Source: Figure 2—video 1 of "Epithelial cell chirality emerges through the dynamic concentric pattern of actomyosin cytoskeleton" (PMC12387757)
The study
The authors culture singly isolated Caco-2 cells, a human colorectal carcinoma epithelial line, on collagen-coated glass, film them live, and test with small-molecule inhibitors and siRNA what the cytoskeleton contributes to the movements of the nucleus and cytoplasm.

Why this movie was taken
It is one of a set of inhibitor movies. The cell expresses Lifeact-RFP (red), which labels F-actin, and is treated with latrunculin A (2 µM), an actin polymerization inhibitor; by the methods, inhibitors were added about 40 min before imaging. Left panel: differential interference contrast (DIC), the channel used in the paper to follow the nucleus. Right panel: Lifeact-RFP, spinning-disk confocal, by the methods a maximum projection of 7 planes 0.5 µm apart. Images every 15 min according to the methods; the printed clock runs from 0 to 420 min. Whether 0 min is the start of imaging is not stated. Scale bar 20 µm.

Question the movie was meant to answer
When actin polymerization is inhibited, what do the cell outline, the F-actin signal, the nucleus and the cytoplasm do over time?

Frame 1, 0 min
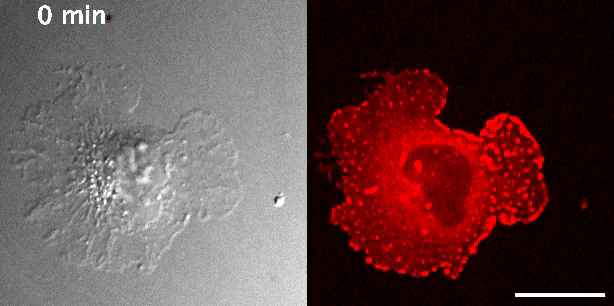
The system is one isolated Caco-2 epithelial cell spread on collagen. Normally, actin polymerization pushes out the thin lamellipodium at such a cell's edge, while myosin II pulls on actin bundles anchored at integrin adhesions. These forces drive a retrograde flow that can move the cytoplasm and turn the nucleus. Latrunculin A binds actin monomers and keeps them out of filaments, so existing filaments are lost as they turn over. The experiment asks which movements survive without that supply.

By this frame the drug has probably been acting for at least 40 min, and the actin network already looks broken down. Lifeact marks no clear stress fibres or arcs; it labels scattered puncta, densest in one lobe, and a beaded rim along parts of the edge. The puncta are probably collapsed actin aggregates or adhesion remnants. The haze around the dark nucleus is probably unbound or monomer-bound probe in the thickest cytoplasm.

The cell nevertheless stays broadly spread, with lobes, notches and thin peripheral strands suggesting partial retraction between persisting attachments. Granules beside the nucleus line up in radial rows, perhaps along microtubules, which latrunculin does not target directly. Whether the nucleus or cytoplasm still moves cannot be judged from one frame.

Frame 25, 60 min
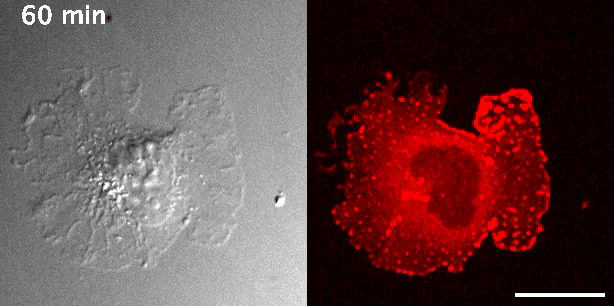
The cell can still spread locally under latrunculin, while the opposite margin slowly comes apart. The lobe beside the nucleus lengthens steadily in both directions along the cell's flank, each end advancing roughly 6 µm in the hour. Lifeact-marked rims and clumps gather at these two ends as the lobe's middle loses its brightest puncta. Puncta in newly covered area make my earlier reading of them as only old remnants too simple; some actin is probably being reassembled or redistributed. Residual polymerization may drive the advance, though pressure or microtubules pushing into a weakened cortex could contribute.

Across the cell, the lamella frays into strands and gaps, probably because the cortex cannot be replenished there. DIC still shows faint outlines in places, so some thin membrane probably remains attached.

The nucleus shifts only about 1.5 µm toward the lobe, keeping its notch on the granule-rich side, with small shape changes but no clear sustained turning. The nearby granules regroup more loosely, so cytoplasmic movement persists without an evident whole-cell swirl.

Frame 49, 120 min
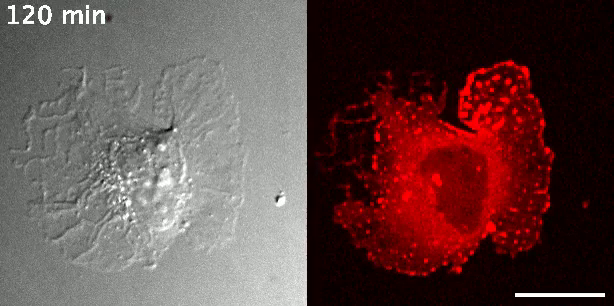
The cell's remaining spreading becomes one-sided, so residual actin activity looks local rather than cell-wide. One end of the flank lobe advances about another 6 µm and bulges across the cleft toward the main body, keeping its Lifeact-rich rim and changing clumps. The opposite end nearly stalls as its rim and puncta dim. Actin or monomers may be redistributing between the ends, but local differences in turnover would also fit.

On the far side, the Lifeact-bearing cytoplasm withdraws by several micrometres to a beaded margin, while DIC outlines stay almost where they were. This supports the idea that thin membrane or retraction fibres remain attached after the actin and cytoplasm drain inward.

The nucleus shifts about 2 µm toward the lobe, and its notch fills in before the outline tapers again, without clear sustained rotation. Granules regroup closer around it, and bright actin clumps appear beside or over it. Cytoplasmic movement therefore persists, but it looks like local rearrangement and inward withdrawal, not an organised swirl.

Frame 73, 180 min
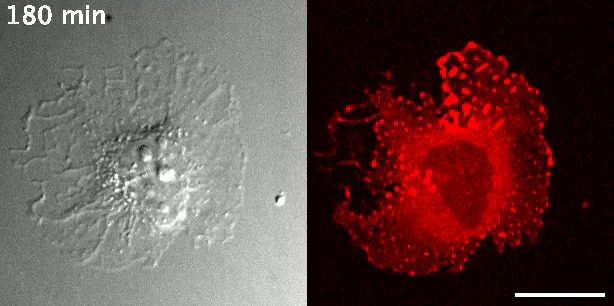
The lobe now shifts sideways along the cell margin, while its actin appears pinned in place instead of flowing inward. Its tip gains about 4 µm, and its side advances about 3 µm across the cleft, largely closing it at the base by 150 min. The outer corner of the tip meanwhile draws back by about 4 µm, so the extension narrows as it moves toward the cleft. Its cleft side then stalls, the cleft gaping briefly again at 165 min, and the near-continuous Lifeact rim breaks into clumps. Several clumps within the lobe hold position to within half a micrometre through successive frames while the edge moves beyond them, so they are probably anchored at adhesions. Residual polymerization or pressure may thus move the edge without a coherent retrograde flow.

On the far side, actin-bearing cytoplasm opens a bay several micrometres deep behind the remaining strands, while the rest of that margin holds still and DIC outlines again largely persist.

The nucleus rounds slightly along its upper border but keeps its position and notch, with no sustained rotation. Granules still rearrange beside it, so cytoplasmic motion outlasts any organised actin array, without forming a swirl.

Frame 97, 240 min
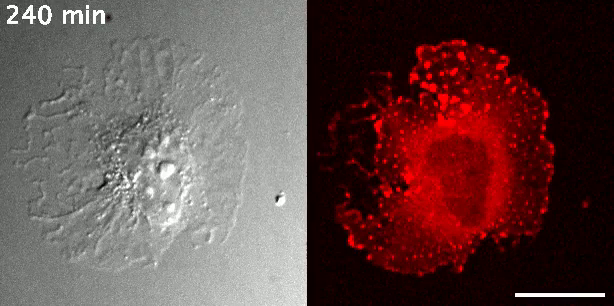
The lobe shows that its edge can still pause and then advance again under latrunculin. Its side, which had stalled over the cleft, now swells by 6-8 µm, fastest between 195 and 225 min, while its tip barely gains. The rim first closes into a smooth, nearly continuous Lifeact band, then breaks into clumps again by 240 min. Some rim clumps stay put as the edge passes, becoming interior puncta. This suggests that the lobe's puncta are partly actin assembled at the edge and left anchored there, without inward flow. Residual polymerization probably builds the rim, though pressure could drive the swelling.

On the far side, the peripheral strands lose Lifeact and fragment, and the bay deepens toward the nuclear notch, with clumps gathering at its head, though the rest of that margin hardly moves. DIC outlines mostly remain.

The nucleus becomes more evenly oval as its notch softens, but its internal bodies show no sustained turning. Granules gather near the bay's head, and a few appear along the nucleus's border under the closed cleft, so their motion remains local, with no swirl.

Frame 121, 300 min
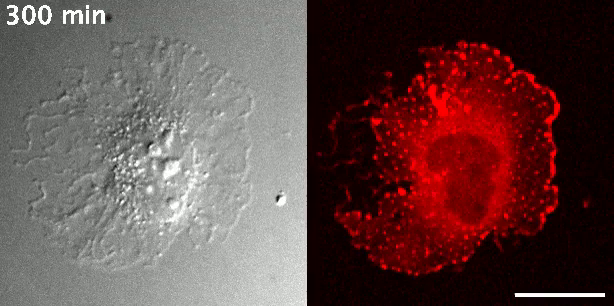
The cell shifts its actin assembly from the lobe's tip to its flank, so residual polymerization under latrunculin still seems to move around the cortex. The flank first creeps out by about 1 µm at a small step near mid-nuclear level by about 255-270 min. Between 285 and 300 min its upper shoulder then advances 2-4 µm and its lower part 1-2 µm, while the stretch between hardly moves. At the same time separate rim puncta give way to a nearly continuous Lifeact band. The DIC edge advances too, so this is real spreading. Meanwhile, the lobe's tip loses its largest clumps and draws back about 2 µm at one corner, while clumps at its base coalesce into one aggregate. Competition for scarce monomers could link these changes, but this is a guess.

On the far side, the main margin stays where it was an hour ago, and small puncta and clumps line the bay, so that part of the cell is not draining steadily.

The nucleus broadens slightly at its upper end and regains its notch, but its internal bodies show no sustained turning. Granules lose their radial rows and loosen into a cloud that spreads along the nucleus's border toward the lobe's base, where the cleft used to be. Cytoplasm is probably entering the newly closed space, and nothing circulates around the nucleus.

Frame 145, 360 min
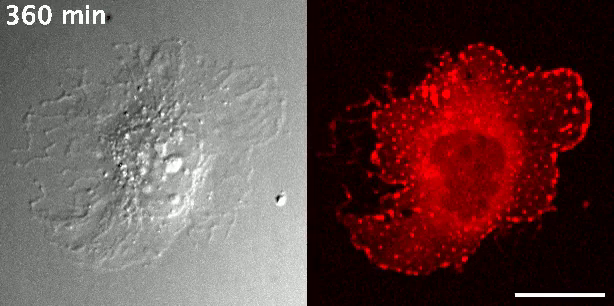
The cell now concentrates its remaining spreading in one place: the flank's upper shoulder grows into a rounded lobe that gains about 7 µm, fastest before 330 min and slower afterwards. DIC shows the same bulge, so new territory is covered. Its Lifeact rim is thickest and nearly continuous at 330 min, then thins and becomes beaded. A few puncta hold position behind the advancing edge, but many are replaced between frames, so anchoring is less clear here than in the first lobe. No coherent inward flow appears. Residual polymerization probably supports the advance, although pressure into a weak cortex would also produce a round bulge.

The lower flank stops advancing and its band breaks into puncta, while the neighbouring lobe's tip narrows, reopening a notch between the lobes. Competition for monomers remains possible but untested. The aggregate at that lobe's base splits into smaller clumps by 360 min. Across the cell, the margin stays put, yet its beads join into a smoother Lifeact rim above the bay from about 330 min, so some assembly probably persists there too.

The nucleus rounds up as its notch becomes shallower, perhaps because pulling on it relaxes, but its bright internal body barely moves. Granules gather closer above and beside it, still without a swirl.

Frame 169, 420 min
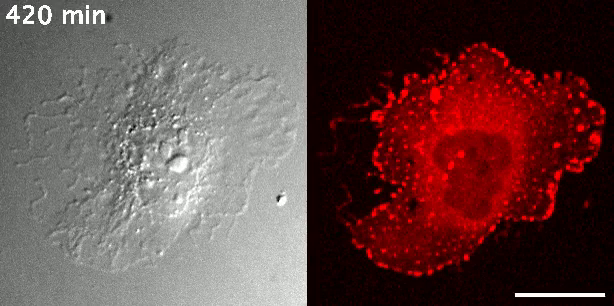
The cell continues its local, alternating spreading seven hours in, so latrunculin seems to have disorganised its actin without wholly silencing the cortex. The shoulder lobe's outer edge gains about 3 µm and its underside sweeps about 4 µm along the flank, so the protrusion also travels sideways. After 390 min its nearly continuous Lifeact rim breaks into clumps on a ragged margin. Several clumps inside it hold position for most of the hour, supporting anchored actin without inward flow here as well. The lower flank first draws in by about 1 µm, then re-extends by a similar amount and rebuilds a smooth band as the shoulder's rim breaks. Shared scarce monomers could link the two, but local cycles of rim assembly would also fit.

On the far side, residual strands fade while the bay persists, its upper lip still lined by a Lifeact rim. The clumps at the first lobe's base coalesce again into one compact mass, so actin remnants can still regroup.

The nucleus regains a tapered, notched outline while its bright internal body shifts only about 1 µm. A few Lifeact puncta appear over it, and the granule cloud stays spread over its side and upper margin. Across the sampled frames, nucleus and cytoplasm deform and rearrange without sustained rotation, as expected if turning needs an organised actin array.

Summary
In a spread epithelial cell, actin polymerization pushes out the edge, while myosin-driven retrograde flow can move cytoplasm and turn the nucleus. Latrunculin A sequesters the monomers. From 0 min this cell lacks clear stress fibres and arcs, with Lifeact mainly in puncta, edge rims and haze. It still changes shape in two opposite ways, and its Lifeact-bearing area grows by about a fifth. On one side, a lobe lengthens along the flank at about 6 µm per hour (0-120 min), shifts sideways and closes the cleft at its base by 150 min, pauses, then swells over it (fastest 195-225 min). Spreading then shifts to the flank (mostly 285-300 min) and its upper shoulder (300-420 min). Lifeact rims close into bands and break into clumps, and many puncta stay put as the edge passes. On the other side, actin-bearing cytoplasm withdraws, mostly before about 165 min, and leaves DIC outlines behind; afterwards mainly the bay deepens, and a Lifeact rim re-forms along its lip from about 330 min. The nucleus drifts 7-8 µm toward the spreading side, as expected if the cell body slowly relocates.

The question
The movie answers this largely for one cell. The outline stays spread but is remodelled, advancing on the flank and fraying opposite (0, 120, 240 and 420 min). F-actin signal persists as puncta, clumps and intermittent rims, without visible arcs or coherent inward flow. The nucleus drifts and changes shape, its notch softening and returning, but its internal bodies turn by no more than roughly 10° over 420 min. The nucleus of an untreated cell in another movie of the same paper turns clockwise through about one and a half turns in that time. Granules do not circulate: their cloud, at first beside the nucleus, spreads along its border toward the former cleft (about 210-330 min), probably as cytoplasm enters the newly covered area. This fits a need for organised actin in rotation. However, it is one treated and one untreated cell, and 15-min sampling could miss brief or reversing movements.

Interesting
1. *Travelling rim cycles.* The edge rebuilds Lifeact bands at changing sites, clearest around 210, 300 and 330 min, and each lobe moves sideways along the margin as it grows. Residual polymerization is likely (moderate confidence), but the drug may also be weakening. Scarce monomers could make sites compete; so could membrane tension, which in neutrophils limits actin assembly at a distance (PMC4900667). Re-dosing, a dose series, tension measurement, and Arp2/3 or formin inhibitors with faster imaging would separate these.

2. *Stationary puncta.* Some rim clumps become fixed interior spots, perhaps actin held at adhesions. I am fairly sure they are stationary in the first lobe from about 135 min and in the shoulder lobe from about 360 min, but unsure what they are. Paxillin or vinculin co-imaging, phalloidin staining and photobleaching would test identity and turnover.

3. *One-sided relocation.* The nucleus drifts toward the spreading flank while the opposite cytoplasm withdraws, leaving outlines that are probably attached membrane. The drift is clear; its cause is a guess. Microtubule forces, residual contractility or pressure could drive it. A membrane marker would test the outlines, and adding nocodazole or blebbistatin would test the forces.

